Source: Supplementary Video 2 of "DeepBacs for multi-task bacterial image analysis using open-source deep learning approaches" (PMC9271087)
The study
The authors train existing neural networks on bacterial microscopy images for several analysis tasks, including finding the outline of each cell (segmentation), and test them on several species.

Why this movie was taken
It applies StarDist, a network that outlines rounded objects, to a time-lapse of live Staphylococcus aureus (the methods name strain JE2) on a thin agarose pad with growth medium at 37 °C. Top row, labelled BL: transmitted light (called bright field in the text, DIC in the methods). Bottom row, labelled NR: Nile Red, a fluorescent membrane dye (grey, brighter where there is more dye signal). Both rows show the same field. Left: image alone; middle: the same image with yellow lines outlining the cells detected by the network; right (ROI): enlargement of the yellow square in the left panel, with outlines. The outlines are computer output, not a stain. The printed clock runs from 0 to 80 min over 17 frames, about 5 min apart. Scale bars 5 µm (left, middle) and 1 µm (right).

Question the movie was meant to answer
How do the cells and their arrangement change over time, and how well do the yellow outlines match individual cells in each imaging mode?

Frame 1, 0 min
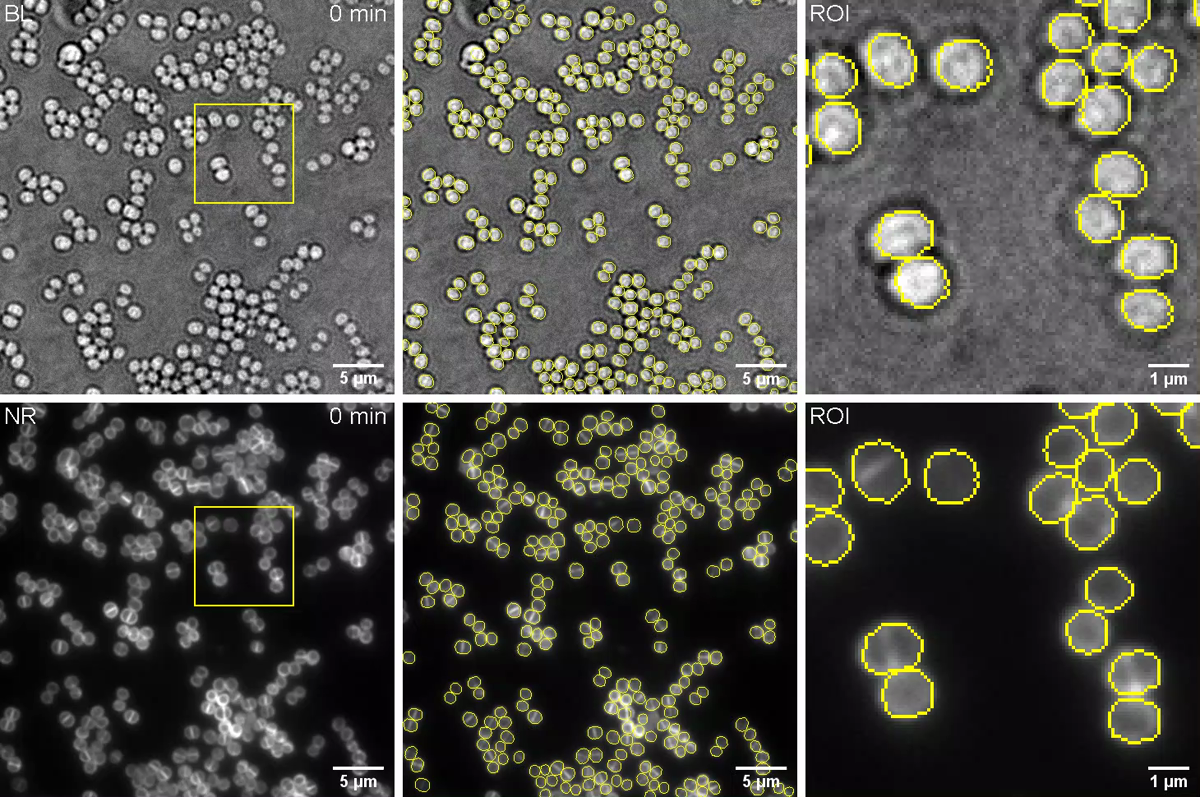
These are *Staphylococcus aureus* cells, near-spherical cocci about 1 µm across, settled on a nutrient agarose pad at 37 °C where they should be able to grow and divide. From other work, each coccus builds a septum inward across its middle, making two hemispherical daughters that share one outer wall until that wall splits within milliseconds. The daughters usually stay attached, and successive division planes tend to be perpendicular, so growth yields clusters rather than long chains. Nile Red reports membrane: a cell's rim, plus a stronger band where a septum stacks two membranes.

The population is already asynchronous at the start. Some cells carry a Nile Red line across the middle, such as one in the enlarged region, while its neighbour shows none and is probably earlier in its cycle. Pairs, small groups and dense clusters sit among open agarose, probably products of divisions before filming, though cells can also clump when spotted. Nile Red is brightest in the crowded clusters, where abutting membranes and septa add signal.

Most cocci have their own outline in both modes, and the septated cell is counted as one, which fits its unsplit wall. Transmitted-light outlines sit slightly off some cell bodies. The test will be whether outlines follow division and crowding.

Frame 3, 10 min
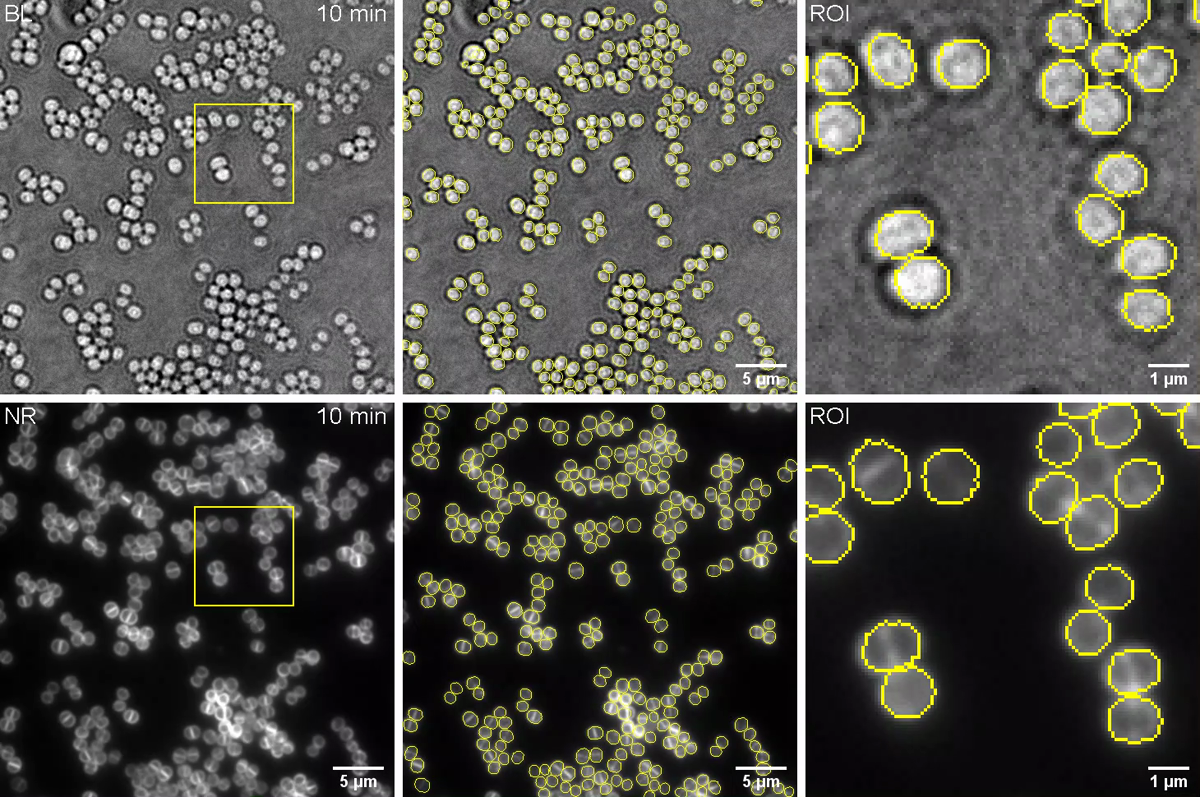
Several cocci are moving deeper into septum building, while none in the enlarged region visibly splits. The cell at the base of the small cluster changes most: its Nile Red signal was patchy at the start and now forms a faint band, about twice as strong relative to the cell body. The upper cells of the isolated pair and of the lower-right pair already had a dim, uneven band at the start, partly mixed with a bright spot at the contact, and theirs has strengthened only slightly. This probably reports membrane folding inward behind FtsZ-guided wall synthesis, though a small focus change could sharpen a band already there. In the two pairs, the band runs roughly perpendicular to the contact with the neighbour, as expected if that contact was the last division plane.

The cell that began with a clear septum keeps it and remains one unit, so its shared outer wall has held for 10 min. The arrangement is almost unchanged.

The small central cell of the cluster loses its Nile Red outline by 5 min but keeps its transmitted-light outline: a missed detection where neighbours' membrane signal blurs its rim, not a lost cell.

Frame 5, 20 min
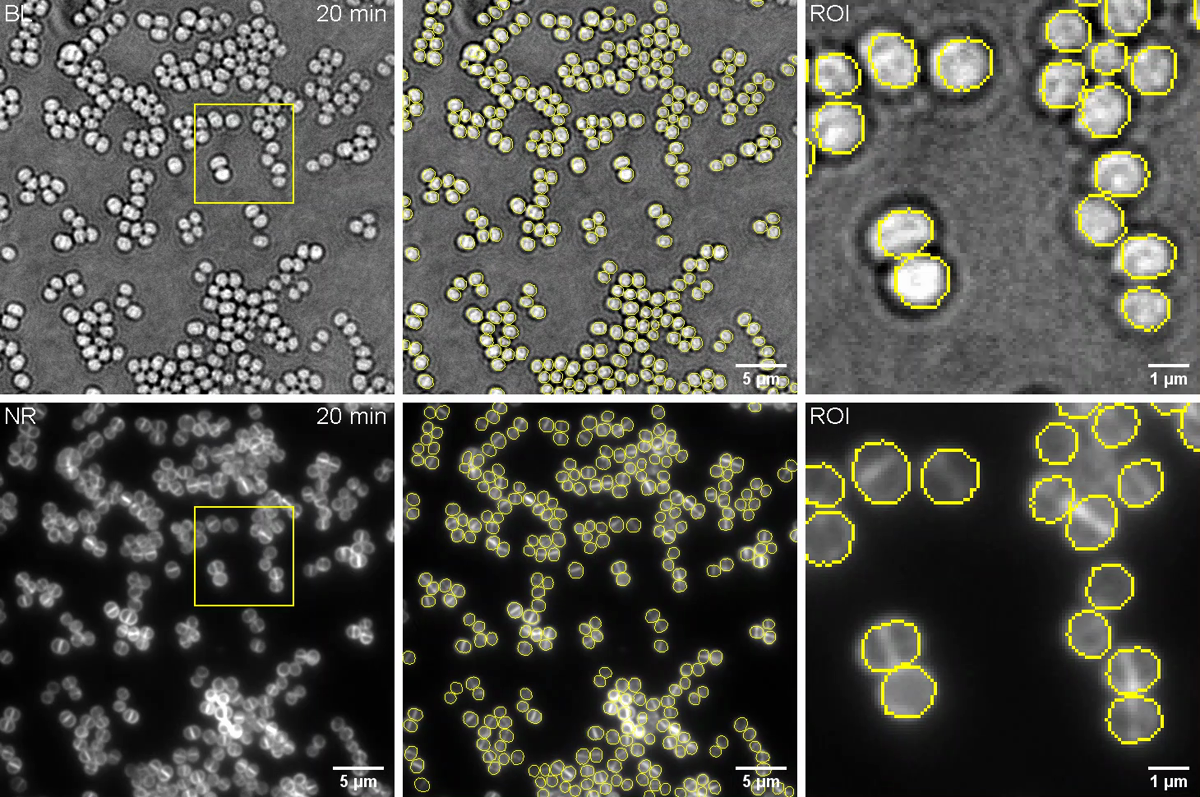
Septum building has advanced in the cells that were just starting it, and more are joining them, but no cell in the enlarged region has split. The cell at the base of the cluster now carries a sharp Nile Red band across its width, and the bands in the upper cells of both pairs are stronger. Fainter bands now appear in the round neighbour of the originally septated cell and in the right-hand cluster cell. That oldest septum did not brighten in step, which weakens the focus explanation and favours real membrane ingrowth. Seen edge-on, though, a band cannot show whether the septum has closed.

The oldest septated cell has stayed one unit for 20 min, probably because its septum is still being completed or its outer wall has not yet been weakened enough to split.

The Nile Red outlines still miss the central cluster cell, and the one to its lower left shrinks while its transmitted-light outline barely changes, so that is probably fitting error rather than cell shrinkage.

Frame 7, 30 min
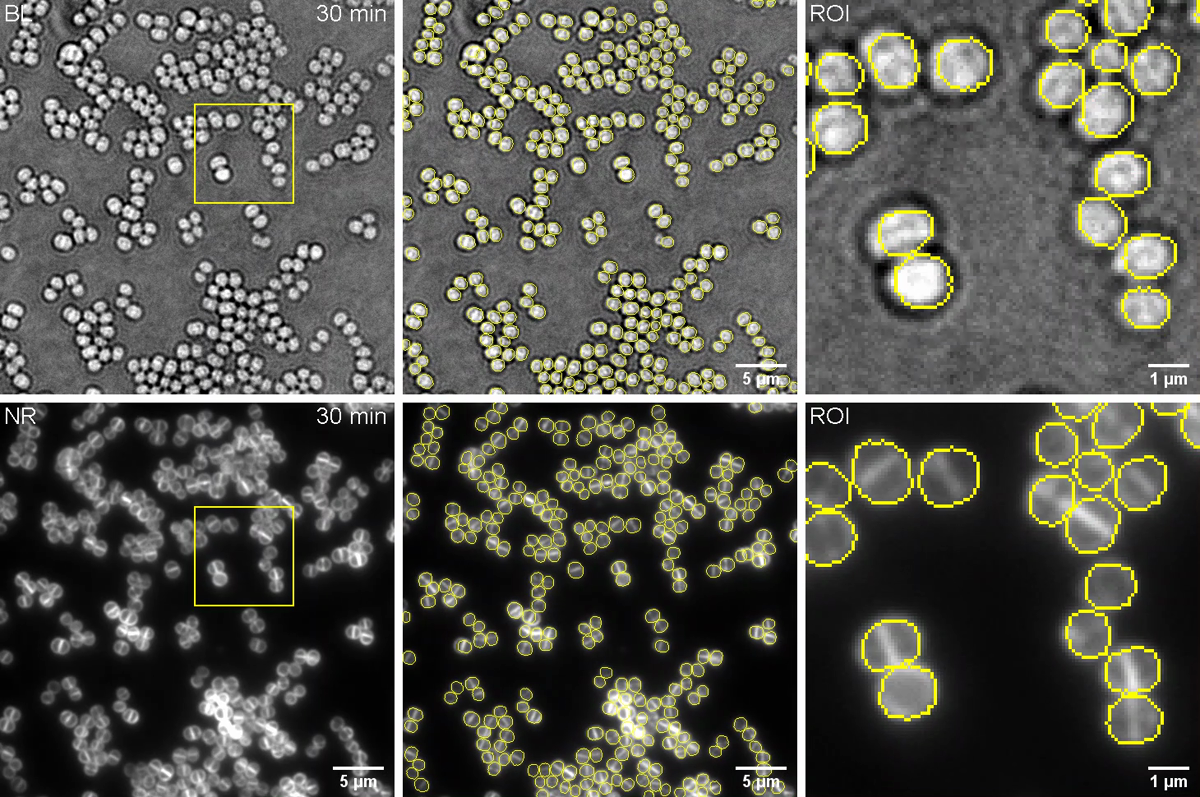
Separation has begun outside the enlarged region, while inside it septation continues without a split. A banded coccus lying alone beyond that region now shows two bodies at an angle in transmitted light, though it was single at 25 min. Nile Red still shows its intact band, so it probably split between the two exposures.

In the isolated pair, the upper cell's Nile Red band has sharpened into a narrow line running toward the contact with its neighbour, and the round neighbour of the oldest septated cell now has a clear diagonal band. Both fit membrane ingrowth behind the growing septal wall. In the lower-right pair, the lower cell carries a fainter band nearly in line with the upper one's. If they are sisters they chose similar planes, which is permitted but not the rule: most JE2 sisters differ by more than 15° (PMC7427965).

The isolated pair's lower cell still has an even Nile Red signal. It may not have started a septum, or its septum may lie flat to the pad and be seen face-on.

The oldest septated cell has held for 30 min. In other work septum synthesis and the stage after closure fill about half of a 66 min cycle (PMC4557339), so this need not mean arrest.

Nile Red segmentation has recovered the central cluster cell and enlarged the shrunken outline beside it, supporting fitting error rather than cell change. In the splitting lone cell, transmitted light outlines one daughter and Nile Red still encloses both.

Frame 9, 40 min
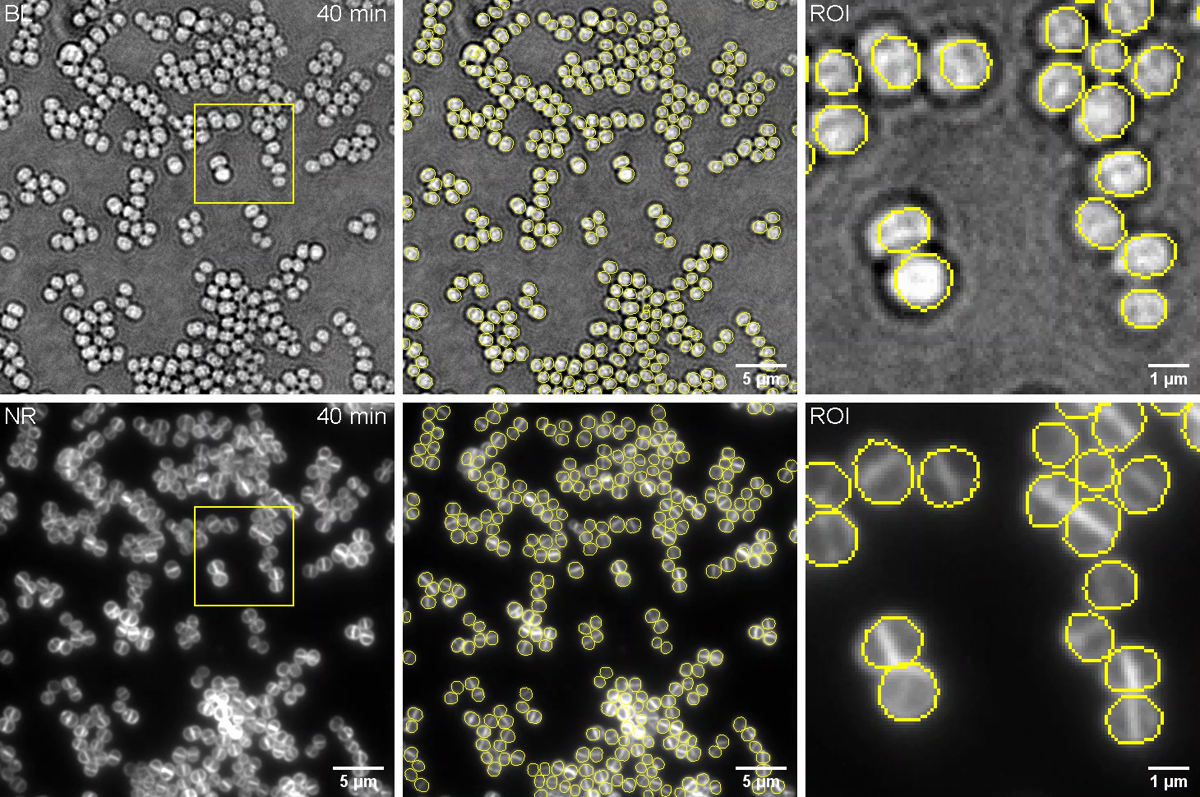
The asynchronous cocci keep closing in on division. No enlarged cell splits yet, but outside that region a second large, banded coccus was single at 30 min and had become two bodies on either side of its band by 35 min, and the first lone cell's daughters have rounded up in both modes. Separation is therefore under way in the field, just not in the enlarged sample.

In the lower-right pair, the lower cell's faint Nile Red band has strengthened into a clear line continuing the upper cell's. The lower-left cluster cell, whose signal was patchy, now has a diagonal band almost in line with that of the base cell beside it, and a faint band appears in the lower of the two cells below the cluster. The two aligned pairs may be sisters that happened to choose similar planes, but their birth was not filmed. The stronger bands probably reflect more septal membrane growing inward.

The isolated pair's lower cell still shows no band. The oldest septated cell has no resolved second body after 40 min, so its shared outer wall probably still holds.

Nile Red outlines enclose each septated cell as one unit. Transmitted-light outlines fit less well: the one on the isolated pair's upper cell leaves out part of its body, where Nile Red encloses most of the coccus.

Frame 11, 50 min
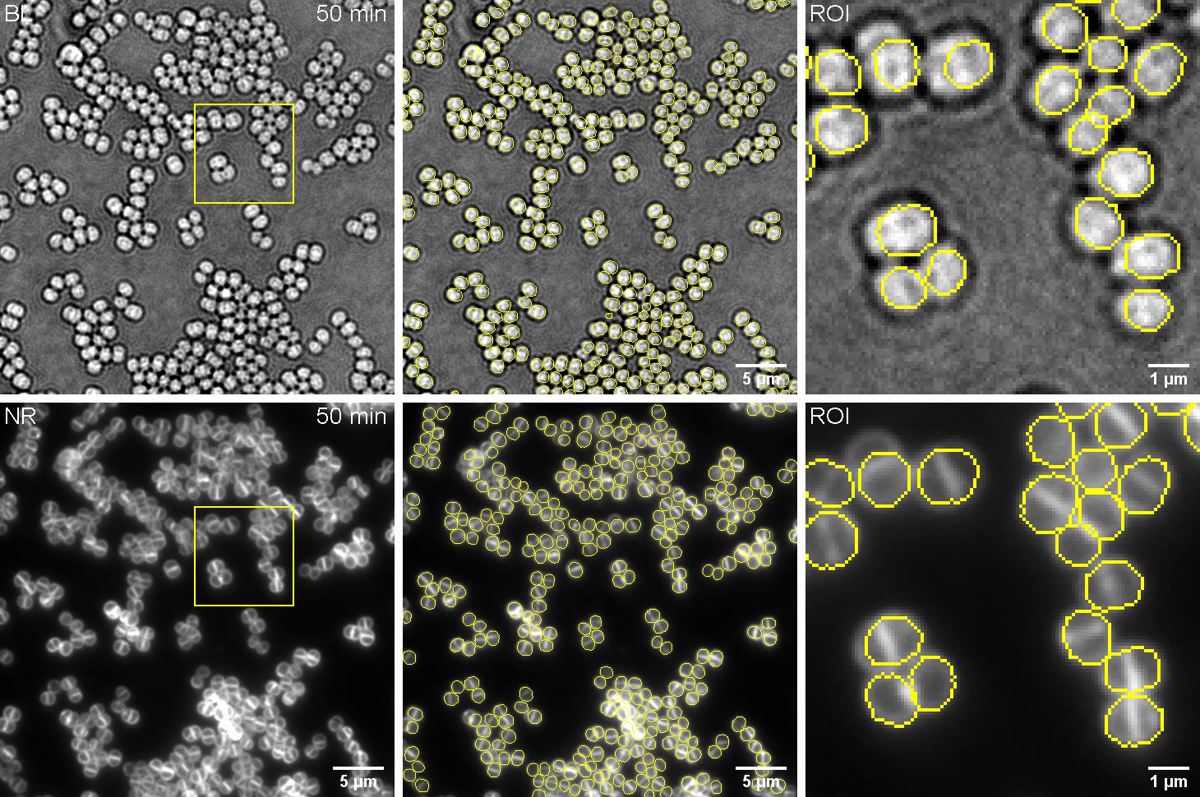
Division has now reached separation in the enlarged region: three cocci there have split since 40 min. The base cell of the cluster has become two smaller cells, displaced to either side of its old Nile Red band, as expected once the septum is complete and wall hydrolases weaken the shared outer wall. Both were still single at 45 min, so this cell and the isolated pair's lower cell popped apart within one frame interval.

That lower cell never showed a band, yet it now lies as two daughters side by side, and its unusually bright transmitted-light image drops at the split, as if a tall body had become two lower ones. Its septum was therefore probably flat to the pad, with the daughters tipping sideways; the earlier option that it had not begun a septum is now unlikely.

The oldest septated cell has also probably separated: a dim, likely out-of-focus partner, faint at 45 min, protrudes beyond its former band. A band appears in the upper cell below the cluster, and the lower one's strengthens.

Outside this region, the lone cell's two daughters, separate for about 20 min, now carry faint Nile Red bands running toward their contact, probably the septa of the next round.

Both modes give the first two enlarged daughter pairs separate outlines, but miss the dim third partner.

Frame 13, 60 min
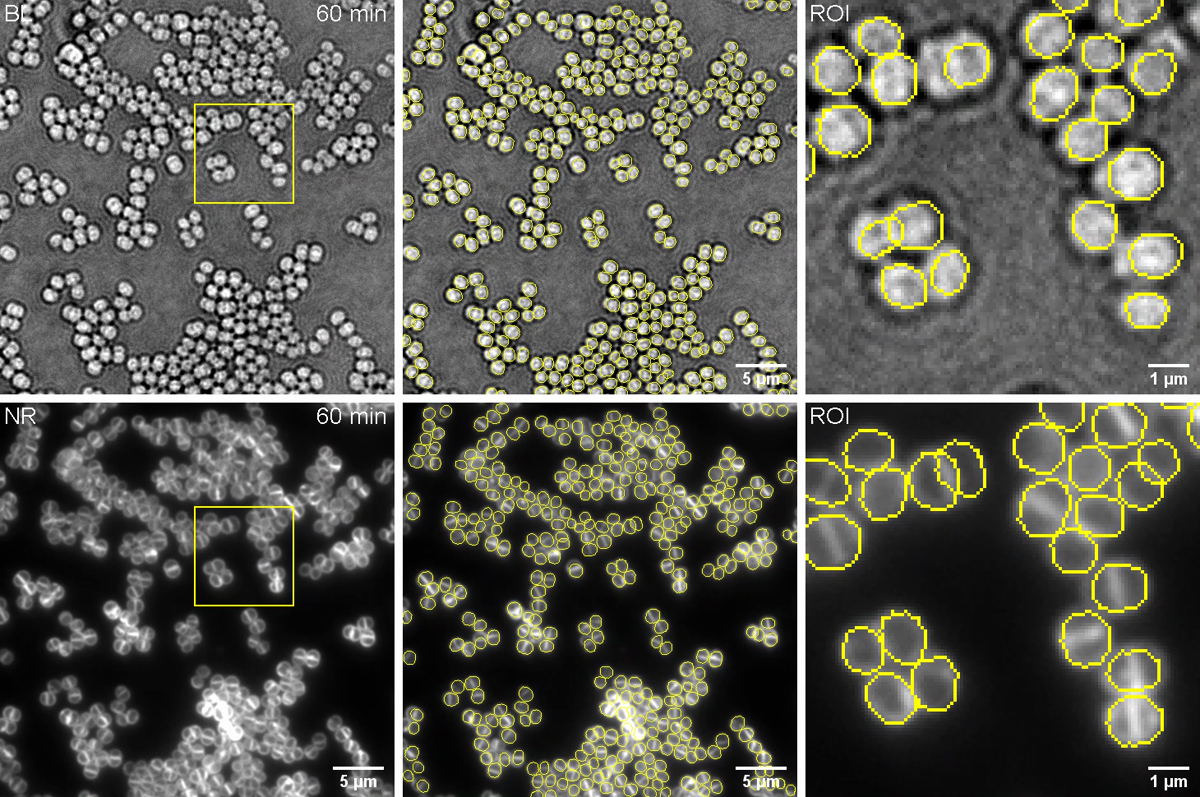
Separation is spreading through the cocci that began septa early. The isolated pair's upper cell, still single at 55 min, has split along a Nile Red band that was dimly present from the start, so at least 55 min passed between visible septum and separation. Its daughters and the lower cell's two form a compact group of four, as expected if each sister divided perpendicular to their shared contact.

The cluster's right-hand cell and the oldest septated cell's round neighbour have probably separated too, about 40 min after their first faint bands: each now has a body protruding beyond its old septum. The oldest cell's dim partner now shows as a distinct coccus, supporting its earlier separation. The lower-right pair keeps strong bands without a clear split, while bands sharpen in the two cells below the cluster. Outside the region, the lone cell's daughters turn their faint bands into clear septa, so early dividers are well into a second round while others finish their first.

Nile Red outlines resolve all four grouped cells and give two overlapping outlines to each probable new pair. Transmitted-light outlines cut off part of one new daughter and still count each probable pair as one cell. Both modes now find the oldest cell's partner.

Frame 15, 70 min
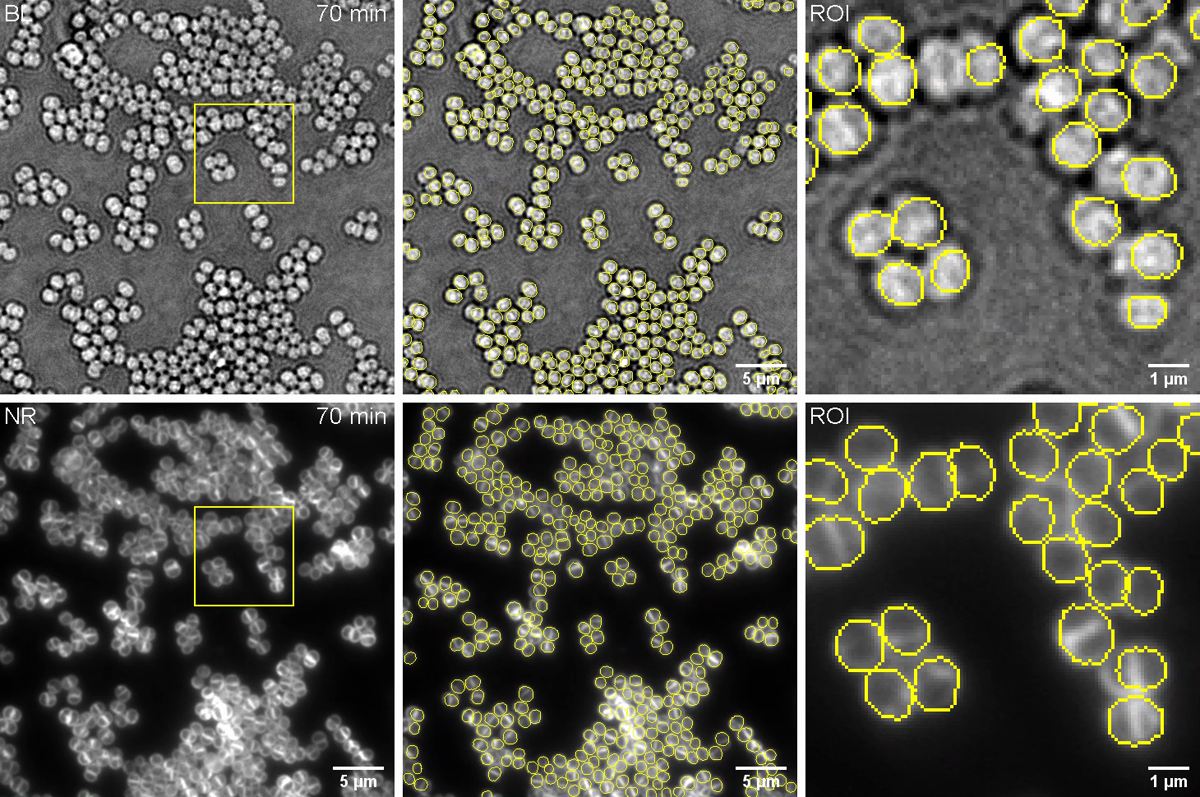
The second wave of separation continues, and probable splits from the last note are now confirmed: the daughters of the round neighbour and of the right-hand cluster cell have moved apart, so their Nile Red outlines now only touch or barely overlap.

By 65 min the lower-left cluster cell had lost its diagonal band, and its daughters lie on either side of the old plane. The upper cell below the cluster also split across its band, only 15–20 min after that band first became clear. Its septum was probably already forming unseen, tilted or out of focus, so first visibility of a band is a poor clock for septum onset. The lower-right pair's upper cell has probably split too, since a body protrudes beside its band, while its likely sister remains single.

In the group of four, one daughter of the upper cell now shows a faint Nile Red band across it, only 10–15 min after separation. This is probably a new septum, though overlapping neighbours' membrane could contribute.

For the lower-left split, each mode outlines a different daughter and misses the other. Transmitted light also misses one daughter in the round neighbour's pair and in the pair below the cluster, where Nile Red outlines both.

